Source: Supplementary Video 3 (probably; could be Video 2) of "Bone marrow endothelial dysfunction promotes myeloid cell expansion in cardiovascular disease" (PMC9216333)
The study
The authors ask whether hypertension, atherosclerosis and myocardial infarction (MI) affect the blood vessels of mouse bone marrow and its production of blood cells. MI is induced by permanent coronary artery ligation.

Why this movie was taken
It belongs to a set of three: control, and two filmed 2 days after MI. The text compares MI with and without a VEGFR2-blocking antibody, so this third file is probably the antibody-treated mouse, but its caption does not say so. It shows skull (calvarial) bone marrow of a living, anaesthetised mouse by confocal microscopy, in a single plane. Fluorescent albumin (albumin-FITC), injected into the blood, labels plasma. The colours are not explained; grey is probably the vessel area from the first image after injection, and green probably albumin signal outside that area. The printed clock runs from 0 to 30 s. Images were acquired every 1.2 s, so the file's 125 frames are probably interpolated. Scale bar length not given.

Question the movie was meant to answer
How does the distribution of albumin inside and outside the marrow vessels behave over 30 s in this condition?

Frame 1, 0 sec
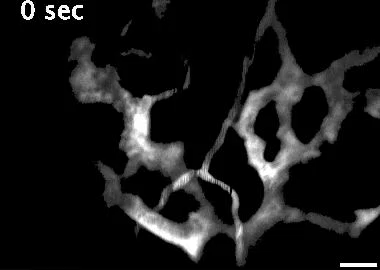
The marrow's blood vessels are holding freshly injected albumin in their plasma, before any escape into the tissue is displayed. Wide, irregular channels join into loops around dark islands of marrow, as expected of sinusoids, the thin-walled vessels that drain marrow and let blood cells leave. A few narrow, straighter vessels cross or join them, probably arterioles or the capillaries feeding the sinusoids. Their fine stripes probably come from red cells, which exclude the albumin, streaming past during the scan, so these vessels appear perfused.

The dark spaces are not empty: in living marrow they are packed with unlabelled blood-forming and stromal cells. Sinusoidal endothelium is known to be leakier than arteriolar endothelium, and VEGF acting through VEGFR2 can loosen endothelial junctions further. The experiment tests how readily albumin crosses this wall two days after MI, probably with VEGFR2 blocked; that treatment is inferred, not stated.

At time zero no albumin signal is shown between vessels, but grey is probably the vessel area defined from this very image, so the clean outline is a baseline rather than proof of a tight barrier. Patchy brightness among sinusoids may reflect how much lumen lies in the focal plane, or uneven dye arrival, rather than differences in leak.

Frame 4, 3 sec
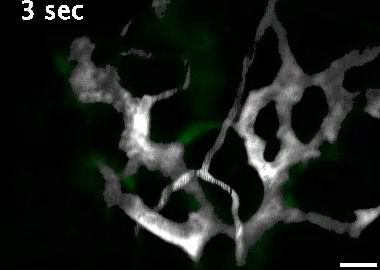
Albumin now appears outside the mapped vessels, but unevenly. Some is probably early leak through sinusoidal walls: faint patches lie against the outer edges of several sinusoids, while most marrow islands, including those inside the closed sinusoid loops, stay nearly dark. These patches are already present at 1 s and strengthen only slightly by 3 s, so no broad front of albumin is spreading into the tissue.

The brightest signal is harder to call leak. It forms a narrow curved band from a sinusoid's corner toward the thin straight vessel, more like a connecting vessel that was dim or still filling in the first image. The broad haze above it, away from any sharp wall, could likewise be a vessel out of focus.

One correction: the stripes in the narrow vessels barely change, whereas passing red cells should rearrange them, so grey is probably largely a held first image and cannot show continuing flow.

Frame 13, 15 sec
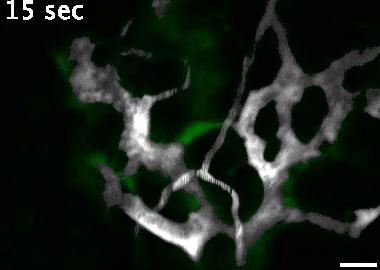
Albumin keeps accumulating outside the mapped vessels, mostly where it was already present, and it does not flood the marrow. The curved band brightens fastest, mainly up to about 10 s, then nearly levels off. The narrow end beside the thin straight vessel nears its final level by about 5 s, the middle by about 7 s, and the broad end at the sinusoid's corner only by 9 to 10 s. Its edges stay sharp and it does not broaden, whereas albumin released into open tissue should blur outward. That strengthens the reading of a slowly filling vessel, probably renewed from the thin-vessel end toward the sinusoid. The corner was already half bright at 1 s, however, and overlapping deeper lumen could make it lag.

The patches against the sinusoids gain signal gradually, with little advance. Albumin probably crosses at a few permissive wall segments, although out-of-focus lumen remains possible. The islands inside the right-hand sinusoid loops gain only a faint signal, about a tenth of the band's, so leak there is small. This restraint would fit VEGFR2 blockade, but one movie cannot show that.

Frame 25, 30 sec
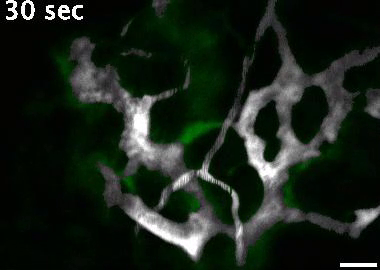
Albumin stops building up in the curved band but keeps increasing slowly elsewhere, so total signal outside the mapped vessels is about a quarter higher at 30 s than at 15 s. The band stays level and keeps its sharp edges, as expected of vessel plasma that has reached the level in circulating blood.

One earlier reading needs correcting: the patch beside the tip of the lower left sinusoid loses about a third of its signal between 15 and 22 s, then partly recovers, so it was not steadily accumulating leak. Plasma in out-of-plane lumen, drifting slightly in and out of focus, explains this better, since leaked albumin would hardly clear from one spot and return.

The pocket against the lower sinusoid still gains modestly at the wall, while the pocket where the left-hand sinusoids nearly meet stays level. The faint signal inside the right-hand loops rises by about two fifths but remains dim. Albumin slowly entering packed marrow would do this, as would a growing out-of-focus haze. Net escape still looks small, compatible with VEGFR2 blockade, but only comparison with the other two mice could show an effect.

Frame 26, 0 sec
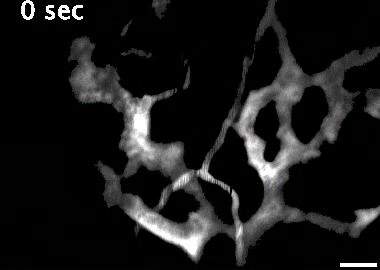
The marrow has not cleared its albumin: the clock has returned from 30 to 0 s, so the recording has restarted and the extravascular signal vanishes everywhere at once. Real clearance would be gradual and uneven, because albumin that has crossed a sinusoid wall must diffuse through packed cells or re-enter the blood.

The restart sets baseline beside endpoint. The sinusoids and narrow vessels look essentially the same in both, down to the stripes probably left by red cells, which further supports a held first image. The movie therefore cannot show whether plasma albumin fell as tissue signal rose.

The net gain over 30 s is strongest in the curved band, then in the pockets beside the left-hand sinusoids and along the right-hand sinusoid's outer wall, then in the upper haze. The islands inside the right-hand loops gain a faint signal, roughly an eighth of the band's. The band's complete absence at 0 s fits a vessel not yet filled, but a mapping threshold or background subtraction could also have hidden a dim one.

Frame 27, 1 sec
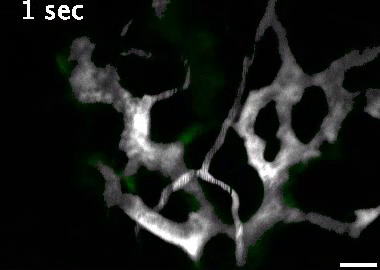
Albumin signal reappears at the same sites as in the first pass: beside the left-hand sinusoids, along the right-hand sinusoid's outer wall, and as a faint band at the left sinusoid's corner. The unchanged vessel pattern makes this almost certainly a replay of the same recording, so it adds no independent evidence that these wall segments leak.

The speed is still informative. Separate sites light up together within about one acquisition interval. Albumin crossing a wall could reach marrow immediately beside it in that time, but diffusion could hardly carry it to the broad haze well away from the mapped walls, which favours out-of-focus vessels there. Part of the jump may also be dim signal hidden by the 0 s mapping.

The band is brightest at the sinusoid's corner and fades away from it, with soft edges at this stage. That could be a vessel beginning to fill or a small local leak; its later confinement favours a vessel.

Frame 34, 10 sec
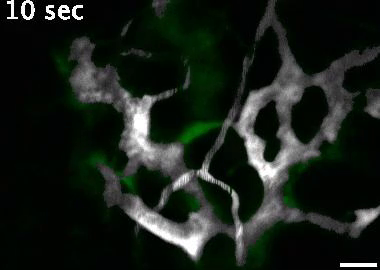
Albumin in the curved band finishes rising first at its far end, not at the sinusoid. At 1 s the band is already half bright at the sinusoid's corner and only about a fifth bright along the rest. Between 2 and 5 s the narrow end beside the thin straight vessel jumps close to its final level; the middle follows by about 7 s and the corner by 9 to 10 s. A small vessel receiving albumin-rich plasma from the thin-vessel end and passing it slowly toward the sinusoid would produce this order. The bright corner at 1 s may be sinusoid plasma lying just outside the map. Albumin diffusing through open marrow would spread sideways, yet the band does not broaden.

The pocket against the lower sinusoid and the right-hand sinusoid's outer wall roughly double but stay close to the vessels, as modest local leak would. The distant haze strengthens without a moving front, again suggesting out-of-focus vessels. The islands inside the right-hand loops gain only a trace. As a replay, this adds timing detail rather than independent evidence.

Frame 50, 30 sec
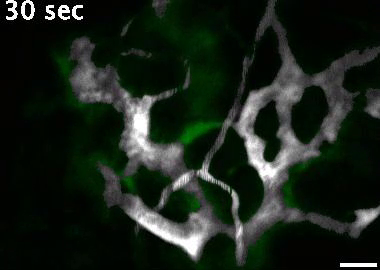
Albumin keeps gathering slowly outside the mapped vessels while filling of the curved band is nearly over, so the two processes separate in time. The band gains only a few percent after 10 s, then stays level and narrow, as expected if its plasma has matched the blood. By contrast, the pocket against the lower sinusoid, beneath the narrow vessel, brightens by about a third on its sinusoid side. Rising here while the band is level is what a slow leak into packed marrow should do.

The patch at the lower left sinusoid's tip fades between about 15 and 22 s and then partly recovers, while signal under the right-hand loops' outer edge becomes clearer at about 25 s. The pattern as a whole does not shift sideways, so a small focus change is the likelier contributor.

The islands inside those loops remain dim but gain signal faster, in proportion, than the bright sites. Their signal is stronger near the walls at 10 s and nearly even by 30 s. Albumin seeping in and spreading through a small island would do this, as would out-of-focus haze; either way there is no widespread barrier failure over these 30 s.

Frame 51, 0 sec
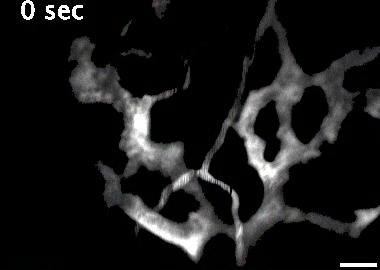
The marrow has not cleared its albumin. The clock has returned to 0 s and every extravascular site goes dark together, so this is another replay, with no new evidence about the barrier.

Comparing endpoint with baseline does show where albumin ended up. The narrow vessel crosses the space between the left-hand and lower sinusoids, leaving two islands in view, and each holds one bright pocket against a vessel. The rest of each island is dimmer, though no longer empty: the middle reaches roughly a quarter to two fifths of the pocket's signal by 30 s. Local escape through a few wall segments, followed by slow diffusion between packed cells, would probably give this pattern; a uniformly leaky wall should outline the whole island. Out-of-focus lumen could also give one bright pocket.

The sinusoid's blunt corner, where the mapped lumen stops, is exactly where the curved band begins. Sinusoids normally continue into other vessels, so the band is probably a branch left out of the first-image map, though a leak at that corner is not excluded. The narrow upper vessel gains no bright cuff, consistent with its wall being tighter.

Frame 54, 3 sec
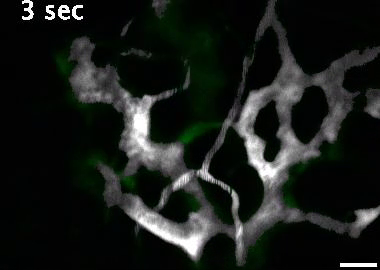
Albumin in the curved band gains fastest at its far end, and signal beside the sinusoids grows modestly over these first seconds. This is again a replay. At 1 s the band is half bright at the sinusoid's corner, with a faint tail running most of the way to the thin straight vessel. By 3 s the corner has changed little, while the narrow end beside the thin vessel has more than doubled, overtaking the middle relative to its own final level. A filling front leaving the sinusoid should reach the middle first, so albumin more probably also enters from the thin-vessel end.

The pocket where the left-hand sinusoids nearly meet appears by 1 s and then stays level, so part of that first step is probably out-of-focus plasma or signal hidden by the 0 s map. The pocket against the lower sinusoid gains about a third, as continuing leak might. The upper haze strengthens without spreading from any wall, and the islands inside the right-hand loops stay nearly dark, showing no early widespread leak.

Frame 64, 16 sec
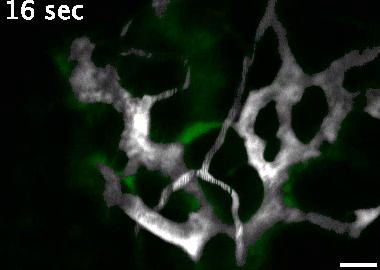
Plasma albumin in the curved band approaches a plateau while a few spots beside the sinusoids keep gaining signal. In this replay the band brightens mostly by about 10 s, then stays nearly level to 16 s without widening, which still fits a small vessel equilibrating with circulating blood.

The pocket against the lower sinusoid, in the island under the narrow vessel, rises more gradually and stays at the wall, and signal along the right-hand sinusoid's outer wall nearly doubles but is broken into small patches. Local escape into crevices between packed marrow cells would probably look like this, although slices of out-of-focus lumen could too.

The pocket where the two left-hand sinusoids nearly meet is less convincing as leak: its brightness and outline change back and forth within seconds. Leaked albumin should not reverse its spread. Blood cells passing through an unmapped lumen there, or small focus changes, could explain it; the surrounding pattern does not move sideways. The islands inside the right-hand loops have gained a faint signal but stay far dimmer than these pockets, so escape remains mainly local.

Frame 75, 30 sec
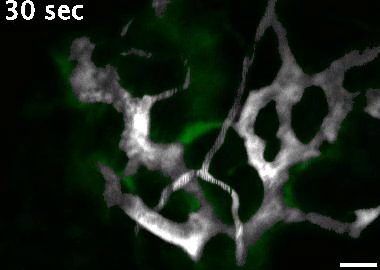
Albumin outside the mapped vessels still increases slowly over these last 14 s, by almost a quarter in total, but mostly as faint signal rather than at new bright sites. As a replay, this adds no independent evidence. The curved band stays level and does not widen, so its plasma has probably matched circulating blood.

The pocket against the lower sinusoid, under the narrow vessel, gains a little more, though most of its rise came earlier. The pocket where the left-hand sinusoids nearly meet fluctuates and ends slightly dimmer. The patch at the lower left sinusoid's tip fades until about 22 s and then partly recovers, and the right-hand outer wall dips until about 25 s and recovers. Tissue does not lose and regain leaked albumin so quickly, so a slight focus change over out-of-plane lumen probably explains these swings.

The dim interiors, including the islands inside the right-hand loops, rise by about two fifths from a low level. Slow seepage between packed cells or broad out-of-focus haze could both do this; fast leak would have filled them. Net escape therefore appears low but continuing.

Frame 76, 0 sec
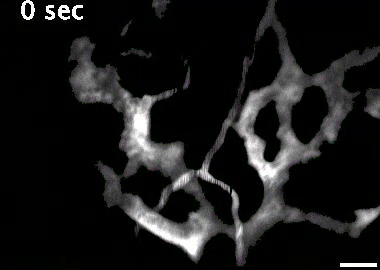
The marrow did not lose its albumin here: every signal outside the vessels vanishes together as the clock returns to 0 s, so this is another restart and adds no evidence about leak or clearance.

The baseline does show why signal outside the mapped vessels cannot all be counted as escape. The narrow vessel leaving the top of the bright left-hand sinusoid is broken by a gap, and the narrow vessel beside the right-hand sinusoid has a dark notch. Both probably remain continuous tubes, so the map seems to miss lumen where red cells exclude plasma, the vessel leaves the focal plane or its signal is too weak. The curved band could be missed lumen of the same kind. The pockets against the sinusoids remain the better candidates for real, local leak.

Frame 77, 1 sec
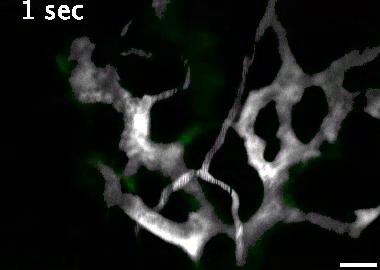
Albumin signal reappears at 1 s in the places seen before, so this is another replay and adds no independent evidence of leak. What it does show is that the brightest early sites lie where mapped sinusoids end: the curved band at the blunt corner, a faint patch beyond the lower left sinusoid's tip, and a pocket beside the short branch that almost meets its neighbour. Sinusoids form a connected network and rarely end blindly, so albumin here is probably partly plasma in continuations or junctions missing from the first-image map.

This weakens my earlier treatment of the pocket where the left-hand sinusoids nearly meet as a good leak candidate, although it also extends into the island, so some escape remains possible. Fainter signal along the flanks of the lower and right-hand sinusoids fits local leak across the wall better, though out-of-focus lumen could contribute. The islands inside the right-hand loops remain dark.

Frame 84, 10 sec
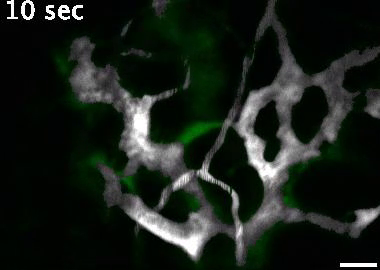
Albumin fills the curved band within seconds, then levels off, while signal beside the sinusoids rises less. As a replay this is no independent evidence, but the band's course suggests why it fills late. By 10 s it runs from the left sinusoid's blunt corner to the thin straight vessel, just where that vessel passes the right-hand sinusoid. It may therefore be a branch that joins the thin vessel, or one that crosses behind or in front of it to link two sinusoids that already held albumin at 0 s. The end beside the thin vessel completes its rise several seconds before the corner does, so plasma probably moves slowly toward the left sinusoid; the frames do not show the junction or any moving cell.

The upper haze rises mostly by about 6 s, much like the band, without advancing from a mapped wall, which supports out-of-focus plasma. The pockets along the lower and right-hand sinusoids strengthen and stay close to the walls, still compatible with local leak. The islands inside the right-hand loops gain only a trace.

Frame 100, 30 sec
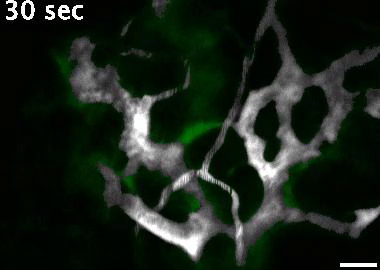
Albumin signal outside the mapped vessels keeps rising between 10 and 30 s, by more than a third in total, but the gain is spread thinly rather than concentrated in new leaks. This is again a replay. The curved band gains only a few percent and stays narrow, so its plasma has nearly matched the blood.

The pocket against the lower sinusoid, beneath the narrow vessel, brightens by about a third at the wall. A layer along the other flank of the same connecting sinusoid also strengthens steadily and fades into the island beside it. Both are compatible with modest leak. The dim islands inside the right-hand loops gain more in proportion, and their signal evens out from wall to centre, as slow diffusion across a small space would do. Haze from vessels above or below could look the same.

The patch at the lower left sinusoid's tip fades from about 15 to 22 s and then partly recovers, while the distant right-hand loops' lower edge becomes clearer only at about 25 s. Separate wall segments are unlikely to close and reopen, so a small focus change probably contributes, which weakens the outer edge's late gain as evidence of leak.

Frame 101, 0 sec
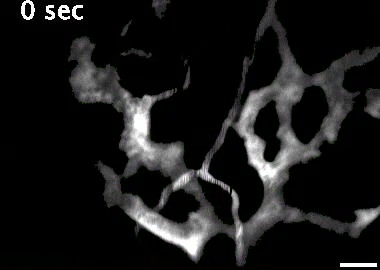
The marrow did not clear its albumin. Every signal outside the vessels disappears together as the clock returns to 0 s, so this is another restart and says nothing new about leak or removal. The sinusoids and striped narrow vessels look the same on both sides of it, as expected if the vessel area is a held first image.

The comparison does refine one point. The narrow vessel leaving the top of the bright left-hand sinusoid has a gap at baseline. By 30 s a faint bridge of albumin signal crosses it, brighter than the marrow on either side but far weaker than the curved band. The dark notch in the narrow vessel beside the right-hand sinusoid also lights up. Plasma is therefore probably present in both: the notch looks like lumen from which a passing red cell had excluded albumin when the map was made, and the vessel probably dips partly out of the focal plane at the gap. This supports the idea that the map misses real lumen, and so the reading of the band as another missed vessel, although its confinement remains the better argument.

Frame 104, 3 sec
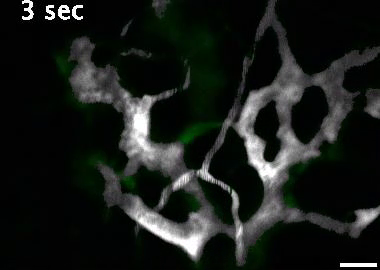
Albumin in the curved band rises first at the end beside the thin straight vessel, while signal beside the sinusoids grows only modestly after its first appearance. This is another replay, so it adds no independent evidence. At 1 s the band is already half bright at the left sinusoid's corner with a faint tail. By 3 s the corner has changed little, but the narrow far end has more than doubled and is nearer its final level than the middle. Slow filling from the sinusoid alone should not skip the middle, so entry from the thin-vessel end is now more likely, with the early bright corner being sinusoid plasma or overlapping lumen.

The pocket where the left-hand sinusoids nearly meet is as strong at 1 s as at 3 s. A leak fast enough to make that first step should have kept adding albumin, so much of it is probably plasma outside the map. The pocket against the lower sinusoid gains about a third and the right-hand outer wall less, which leaves room for some leak. The right-hand loop islands stay nearly dark.

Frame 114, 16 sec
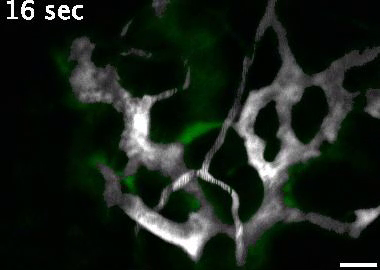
Albumin in the curved band climbs toward a plateau while signal beside the sinusoids gains less and stays local. This is again a replay, so it is not independent evidence of leak. Between 3 and 10 s the band nearly doubles, then rises only slightly to 16 s with its edges still sharp, as a lumen nearing the blood's albumin level would. Its end beside the thin vessel is nearly complete by 5 s, and the corner at the sinusoid only by 9 to 10 s.

The band is broad at the sinusoid's corner and tapers toward the thin vessel, which resembles the transition where marrow arterioles open into wide sinusoids (PMC7156750). Such a link should carry blood toward the sinusoid, and the order of filling agrees. Lumen at another depth overlapping the corner could still mimic the delay.

The pocket against the lower sinusoid gains signal gradually at the wall, and signal along the right-hand outer wall strengthens in small patches, both compatible with modest leak. The pocket where the left-hand sinusoids nearly meet mainly fluctuates. The right-hand loop islands gain a faint signal, about a tenth of the band's.

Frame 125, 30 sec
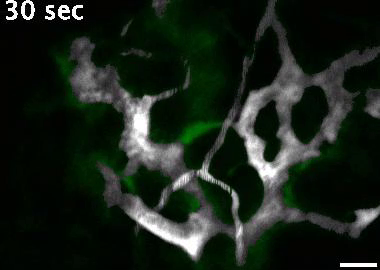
Albumin release from the marrow vessels has slowed but not stopped: total signal outside the map rises by almost a quarter between 16 and 30 s, mostly as faint, diffuse gain. As another replay, this adds no independent evidence. The dim haze beyond the outer wall of the left-hand sinusoids becomes slightly broader and has no sharp edge. Slow escape diffusing between packed cells would look like this, but so would plasma in vessels above or below the plane.

The curved band stays level without broadening, so its albumin probably stays in a lumen that has matched the blood. The patch at the lower left sinusoid's tip fades until about 22 s and then partly recovers, which leaked albumin would hardly do; a slight focus change over unmapped lumen fits better.

The pocket against the lower sinusoid gains a little and does not disperse, and the layer along the same sinusoid's other flank keeps strengthening, so any escape there is probably slow. The right-hand loop islands rise by about two fifths but end at only about an eighth of the band's signal.

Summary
Marrow sinusoids are thin-walled vessels that drain blood and let blood cells leave. Their endothelium limits how much plasma albumin enters the surrounding packed marrow. At 0 s albumin outlines wide, looping sinusoids and narrower, straighter vessels, probably arterioles or capillaries. By 1 s faint albumin signal appears outside this map, beside the left-hand and lower sinusoids and along the right-hand sinusoid's outer wall. A curved band links the left sinusoid's blunt corner to the thin straight vessel. Its thin-vessel end nears its final level by about 5 s and its sinusoid end by 9 to 10 s; it then stays level without widening, so it is probably a slowly filling vessel. Signal in pockets at the walls rises less and hardly spreads, as slow local leak would, though out-of-focus plasma could look similar. A patch at the lower left sinusoid's tip fades between about 15 and 22 s and partly recovers, probably through a slight focus change. The islands within the right-hand loops stay dim but gain signal steadily. Later passes replay the same 30 s.

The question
This movie answers the question partly. Within 30 s, albumin signal outside the mapped vessels appears early (1 s), reaches nearly three quarters of its final total by 10 s, and keeps rising slowly to 30 s, mostly as faint diffuse gain. It is strongest in the curved band, weaker at some sinusoid walls and in haze, and weakest among the islands inside the right-hand loops. Net escape therefore looks small, and some of the signal is probably plasma in vessels missing from the map. The vessel area is a held first image, so its plasma albumin cannot be followed. In the companion movies the enclosed islands fill more: at 25 s they reach about 9 to 23% of mean vessel brightness here, 14 to 30% in the control and 33 to 49% two days after MI. That order would fit VEGFR2 blockade limiting leak after MI, but there is one mouse per movie, display scaling may differ, and the treatment is inferred.

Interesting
1. The curved band fills over seconds beside sinusoids already full at 0 s, finishing first at the thin-vessel end. It may be a slow link carrying plasma from the thin vessel toward the sinusoid. I am fairly confident it is a lumen and moderately confident about direction, because the corner was already half bright at 1 s. An endothelial label, a z-stack and tracked red cells would test this.

2. Albumin collects in one pocket in each of the two islands between the left-hand and lower sinusoids, and in a layer along the connecting sinusoid's other flank, while the rest stays dimmer. Leak may be confined to certain wall segments, perhaps with looser junctions or migrating cells. Confidence is low to moderate, because out-of-focus lumen could mimic it. Volume imaging with VE-cadherin and a larger tracer that stays in blood would help.

3. A faint, short streak appears by about 5 s and strengthens to 30 s in the dark island between the thin vessel and the right-hand sinusoid, apart from any mapped wall. It could be a fine capillary or albumin in a cleft between cells. Confidence is low; endothelial labelling and deeper optical sections would distinguish these.

